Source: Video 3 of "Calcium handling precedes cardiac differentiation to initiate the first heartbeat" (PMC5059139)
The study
The authors live-image cultured mouse embryos from the first discernible cardiac crescent (their stage 0) through stages 1 to 3 to the linear heart tube, and test with channel and exchanger inhibitors how calcium handling and beating are established.

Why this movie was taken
It is part of the basic description of calcium activity in the forming heart. A wild-type embryo (C57BL/6 x CD1), with the overlying yolk sac endoderm removed, was loaded with the calcium dye Cal-520. Rainbow colours show Cal-520 emission, with the signal at a resting phase subtracted; gray is the simultaneous DIC image. Single panel, one confocal optical section, 20x objective, about 10 frames per second, 200 frames; the printed clock runs from 0 to 19 s. Scale bar 100 µm. No drug is mentioned. The caption and file order say stage 0, but a companion movie of a stage 1 embryo has a similar display and the frames do not print the stage, so the stage is not fully certain.

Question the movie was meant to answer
Is there calcium activity in the cardiac crescent at this stage, and if so, where does it occur and how is it arranged in space and time?

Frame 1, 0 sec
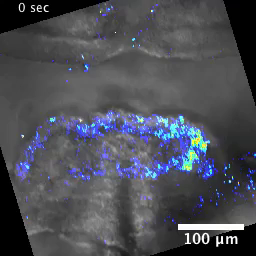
The cardiac crescent is the sheet of mesoderm that arches across the embryo's midline with an arm on each side, where progenitors are becoming cardiomyocytes before they fold into the heart tube. In mature heart muscle, depolarisation opens L-type calcium channels, the entering calcium releases more from the sarcoplasmic reticulum, and pumps and the sodium-calcium exchanger then clear it, while gap junctions carry excitation from cell to cell. How much of this machinery works in the crescent is unsettled here. Cal-520 reports cytosolic calcium, and this undrugged movie asks whether crescent cells raise it singly, in groups or as a travelling wave.

Calcium in the crescent is already above its resting reference as the recording opens. The elevation follows the arch from arm to arm, with a weaker band crossing the midline on the inner side, and is clearly highest along one flank. The opposite arm is only slightly raised, and the tissue enclosed by the arch is mostly quiet. Such a gradient could be a wave caught partway, a local group of active cells, or uneven dye loading and focus in one optical section. Isolated specks beyond the crescent are probably noise or subtraction residue. One frame cannot show direction, rhythm or contraction.

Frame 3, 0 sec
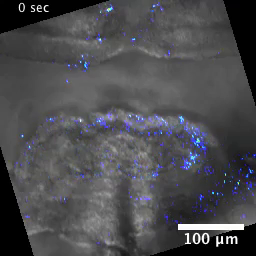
The crescent cells are clearing calcium from their cytosol, so the recording opened at or after the peak of a shared transient rather than on a steady elevation. In about 0.2 s, Cal-520 signal falls along the whole arch and in the inner band, with no new front appearing. The opposite arm and inner band are nearly back to reference first, while the brightest flank declines too but keeps small raised patches longest. That flank may have fired last, or simply started higher; a decay alone cannot separate these.

Such a quick, tissue-wide fall fits active removal, probably by sodium-calcium exchange, reuptake into stores or both, and cells that fired within a fraction of a second of one another, perhaps through gap junctions. Uneven dye loading may still shape the gradient but cannot explain the drop. Specks outside the crescent do not fall with it, supporting their reading as noise. Any movement of the tissue during this decay is too small to call yet.

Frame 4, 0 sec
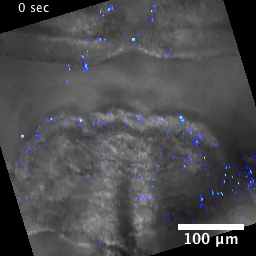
The crescent cells have nearly finished clearing the transient. Cal-520 signal in the brightest flank, the last region still raised, has now broken down into a few weak patches, and the rest of the arch and the inner band are close to reference. The flank's inner patch faded the most, while the patch nearer the arch's outer side lingers faintly. With scattered signal this sparse, that order is too weak to read as a direction of travel.

The whole decay fits within the first second, so the flank's high calcium was part of a transient and not a standing elevation. Extrusion and store uptake could each do this, and the frames cannot tell them apart. One compact spot on the arch's edge has not dimmed; it may be a slower cell or simply noise, like the unchanged specks outside the crescent. No cell group refires. The tissue beside the far flank shifts by about 0.3 µm as its calcium clears, which may be a weak twitch relaxing, but one shift this small proves little.

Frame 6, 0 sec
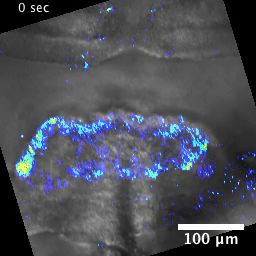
The crescent cells are firing a second transient, and this one travels. Within about 0.1 s, Cal-520 signal rises along the arm that was nearly quiet at the opening, strongest at its outer tip, while the other flank stays near reference. About 0.1 s later calcium has risen past the midline and down that flank, with the inner band filling in the same direction. The tip is probably nearest the initiation site, although it lies at the edge of the field, so the true origin could be beyond it.

Covering a path of about 300 µm in no more than 0.2 s means a speed of at least 1.5 mm/s, far faster than diffusion-driven calcium waves in other cells. Excitation probably spreads electrically through gap junctions, opening calcium channels cell by cell. The lingering flank at the opening therefore probably fired last. Calcium activity repeats within a second, but one interval cannot establish a regular rhythm. The initiating arm itself shifts by nearly half a micrometre as its calcium rises, too little to see easily by eye, and probably a weak first twitch.

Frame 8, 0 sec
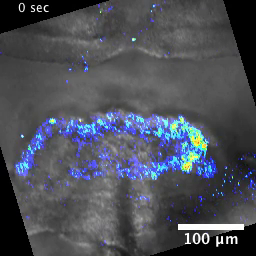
The crescent cells are now out of phase: those on the initiating arm are clearing calcium while those on the far flank are still raising it. Over about 0.2 s, Cal-520 signal at the first arm's tip drops from the highest in the crescent to low, whereas the far flank climbs to become the highest. The inner band follows the same order, fading on the initiating side while its far end stays raised. A small patch just lateral to the far flank rises along with it and not after it, so it is probably part of the same active arm.

Since both rise and fall come first on the initiating arm, stronger dye loading in the far flank cannot alone explain the sequence. The flank-heavy pattern now resembles the opening frame, supporting my reading that the flank fired last there too. Removal within about 0.2 s probably involves sodium-calcium exchange, store uptake or both. The tissue movement follows the same order: the initiating arm moves back while the far flank shifts by about 0.4 µm. The calcium wave therefore probably drives a weak twitch that passes across the crescent.

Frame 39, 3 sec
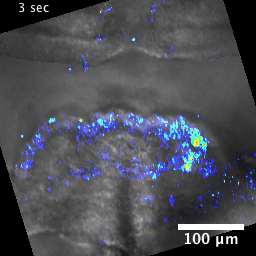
The crescent cells are repeating the same travelling transient three seconds on, which supports a rhythm rather than a chance second firing. Nearly the whole crescent returns close to its resting reference. Cal-520 signal then rises at the outer part of the initiating arm, spreads past the midline within about 0.1–0.2 s, and peaks last in the far flank, which is now clearing. Similar phases recur about every 0.75 s, or roughly 80 per minute.

The fixed origin and path suggest a pacemaker-like group at or beyond that arm's tip, driving neighbours through electrical coupling, though no frame shows that mechanism. In the far flank calcium rises in about 0.2 s and clears over about 0.3 s, only slightly longer than in the initiating arm, so removal is similar on both sides. The inner band and lateral patch join each wave, so both probably belong to the active tissue. At the midline the band is already past half its peak when the outer arch has barely begun, so the band may be a faster route, although line-by-line scanning can skew timing within a frame. The far flank again shifts by about half a micrometre during the transient, so its weak twitch recurs with the calcium.

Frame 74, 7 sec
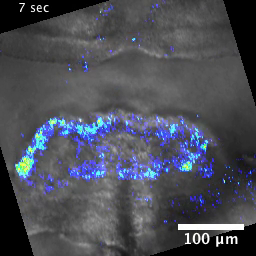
The crescent cells are keeping the same rhythm and route about four seconds and several cycles later, with no sign of run-down or a shifting origin. Cal-520 signal in the far flank fades to a trace and nearly the whole crescent rests for about 0.1 s. Calcium then rises at the initiating arm's tip and reaches the far flank about 0.1 s later, while the tip is still high. The interval is again about 0.75 s.

That shared rest weakens one alternative to a pacemaker-like group: excitation circling continuously around the arch and inner band. The band also runs from the initiating side toward the flank, not back as a loop's return path, although a route outside this optical section remains possible. On the initiating side the band and arch rise together, but at the midline the band reaches three-quarters of its peak while the arch is at one-third. A constant scanning offset would not appear only at the midline, so excitation probably crosses it faster through the band. Removal keeps pace with each firing, so calcium does not build up. Both lateral arms still shift by about 0.6 µm with each transient, a weak but regular beat.

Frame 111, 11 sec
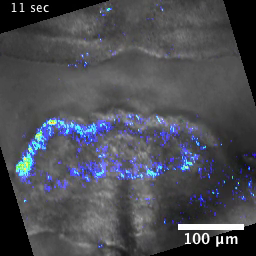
The crescent cells still fire as one rhythmically driven tissue after several more cycles, with the same starting arm, a similar interval of about 0.75 s and no obvious loss of Cal-520 signal at the peaks. Nearly all of them return to rest, then calcium rises in the initiating arm alone while the midline and far flank stay quiet. That restart, with no activity visible leading into it, again favours a pacemaker-like group at or beyond the tip.

About 0.1 s later, the inner band is raised across the midline to the inner end of the far flank, while the outer arch there is only weakly raised. The outer corner of the flank is the quietest part. This strengthens the case for the band as a faster parallel path: the two routes are level on the initiating side and separate only at the midline, so scan timing is an unlikely cause. The far flank may therefore receive excitation first at its inner end and slightly later through the arch. The weak twitch of both arms continues with each transient, so calcium release here is already linked to movement.

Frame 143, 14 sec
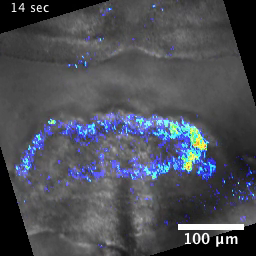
The crescent cells are still completing a full calcium cycle on every beat of the rhythm, with the same starting arm, path and interval of about 0.75 s after some 14 s. The transient outlasts its own travel: Cal-520 signal crosses the crescent in about 0.15 s, while each region stays raised for about 0.5 s, or 0.3 s above half its peak. Both arms are therefore briefly high together before the initiating arm clears and the far flank peaks, so single frames can look synchronous although activation is sequential.

The initiating arm falls over about 0.2–0.3 s, and the far flank follows a similar course slightly later from a higher peak, so later firing and a larger signal account for most of its lingering. The near-complete rest before each restart suggests removal, by exchanger, stores or both, still matches entry or release. The tissue of both arms still shifts by roughly half a micrometre per beat, in the arm's case within about 0.05 s of its calcium rise, as expected if calcium is driving weak contraction.

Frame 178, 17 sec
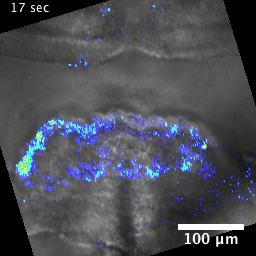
The crescent cells remain one coupled, rhythmic tissue near the end of the recording, with no visible run-down or change of starting arm. Within this cycle, Cal-520 signal peaks in the initiating arm, then in the far flank, and falls almost to rest before that arm fires again, about 0.7 s after its previous rise. A pacemaker-like group at or beyond its tip therefore still fits best.

In the new wave, the inner band at the midline is at about 60% of its own peak while the outer arch there is below 30%, although the two are level on the initiating side. Scaling each region to its own peak removes the objection that stronger patches simply become detectable sooner, so the band's lead is probably real. The inner end of the far flank is only slightly ahead of its outer part, as if both routes converge there within a few hundredths of a second. The weak twitch of the arms continues, so some contractile apparatus is probably working, if immature. Without inhibitors, the channels and removal routes stay unidentified.

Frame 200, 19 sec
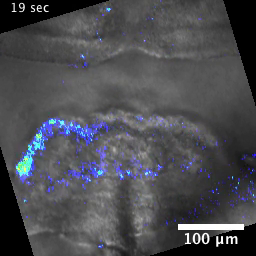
The crescent cells end the recording as they have behaved throughout, starting another wave from the same arm about 0.75 s after the last. Cal-520 signal in the far flank peaks after the initiating arm has begun clearing, then falls almost to rest within about 0.3 s. Calcium rises next along the initiating arm alone, and 0.1 s later the front has advanced roughly 100 µm toward the midline. Over the whole path of about 300 µm, the usual delay of 0.15 s gives about 2 mm/s, still consistent with electrical coupling.

The inner band is now raised past the midline while the outer arch there is still quiet, as is most of the far flank. On the initiating side the two are level, so the arch probably conducts more slowly across the midline and the band carries the wave over first.

Calcium activity here is therefore tissue-wide, periodic and directional, with no clearly independent single-cell firing, and each transient comes with a weak twitch of under 1 µm in the arms. Which channels set the rhythm, this movie cannot show.

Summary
The cells of the cardiac crescent act as one electrically active tissue, raising and clearing calcium in a repeating, directional wave. The recording opens late in one transient (clock 0 s), with calcium lingering in the far flank. All 27 later waves start at or beyond the outer tip of the opposite arm (26 complete, the last cut off), cross the arch and inner band in about 0.15 s, and peak last in the far flank. Each region stays raised for roughly 0.5 s, then returns almost to rest. Waves are evenly spaced at 0.75 s (80 per minute), without obvious run-down through 19 s.

A path of about 300 µm in 0.15 s means about 2 mm/s, which probably reflects electrical spread through gap junctions from a pacemaker-like group. Removal keeps pace with each firing, but this movie cannot separate exchanger from stores. Both arms twitch weakly, shifting by about 0.6 µm with every transient, while the head region does not. The crescent is therefore probably already contracting, too weakly to see easily by eye.

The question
Yes: calcium activity is present and lies mainly in the crescent: both arms, the arch across the midline, an inner band and a lateral patch. It is periodic, tissue-wide and sequential, not independent firing of single cells. The opening frames (0 s) show the wave passing from one arm to the far flank, frames at 3 and 14 s show the same late phase, and the last frame (19 s) shows a wave restarting in the initiating arm.

The stage is probably 1, not 0. The study's transmitted-light movie of beating regions in a stage 1 embryo shows this same field, matching frame for frame, and circles the two arms that twitch here. Two companion calcium movies instead show single cells or small groups glowing for seconds without a common rhythm, and one is captioned stage 0, so the captions and files may be out of step. This movie therefore shows the coordinated, beating state. It cannot show how it arose from unsynchronised activity, and one optical section may miss the true origin.

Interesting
1. One arm starts every wave. One side may already hold the dominant pacemaker, or this embryo may be unevenly developed or mounted. Other authors took laterally propagating crescent transients as evidence of left–right asymmetry, yet found no side difference in troponin T or Nkx2-5 reporter (PMC5731822). The lateral crescent also holds Sfrp5-expressing cells, and that expression continues into the venous pole, which forms the sinus venosus (PMC5355806), so a lateral origin is plausible. The fixed side is well supported here, its generality is not. Map many embryos of known orientation with a wider field, then separate the arms and compare their rates.

2. In every wave the inner band rises about 0.06 s before the outer arch at the midline, though the two are level on the initiating side. The arch may conduct more slowly at the midline, where the two sides join, or the band may be better coupled. I am fairly confident of the lead, less so of its cause. Fast camera imaging, cutting the band, and staining for cardiac troponin T and connexins would test this.

3. Large calcium transients drive only a sub-micrometre twitch. Excitation may mature ahead of the contractile apparatus, or movement may be partly out of plane. In other mouse embryos troponin T is absent or weak just before the crescent forms and rises as it folds (PMC5731822). I am confident the movement is locked to calcium, only moderately about why it is small. Track motion in three dimensions, stain sarcomeres and follow the same embryo until it beats strongly.

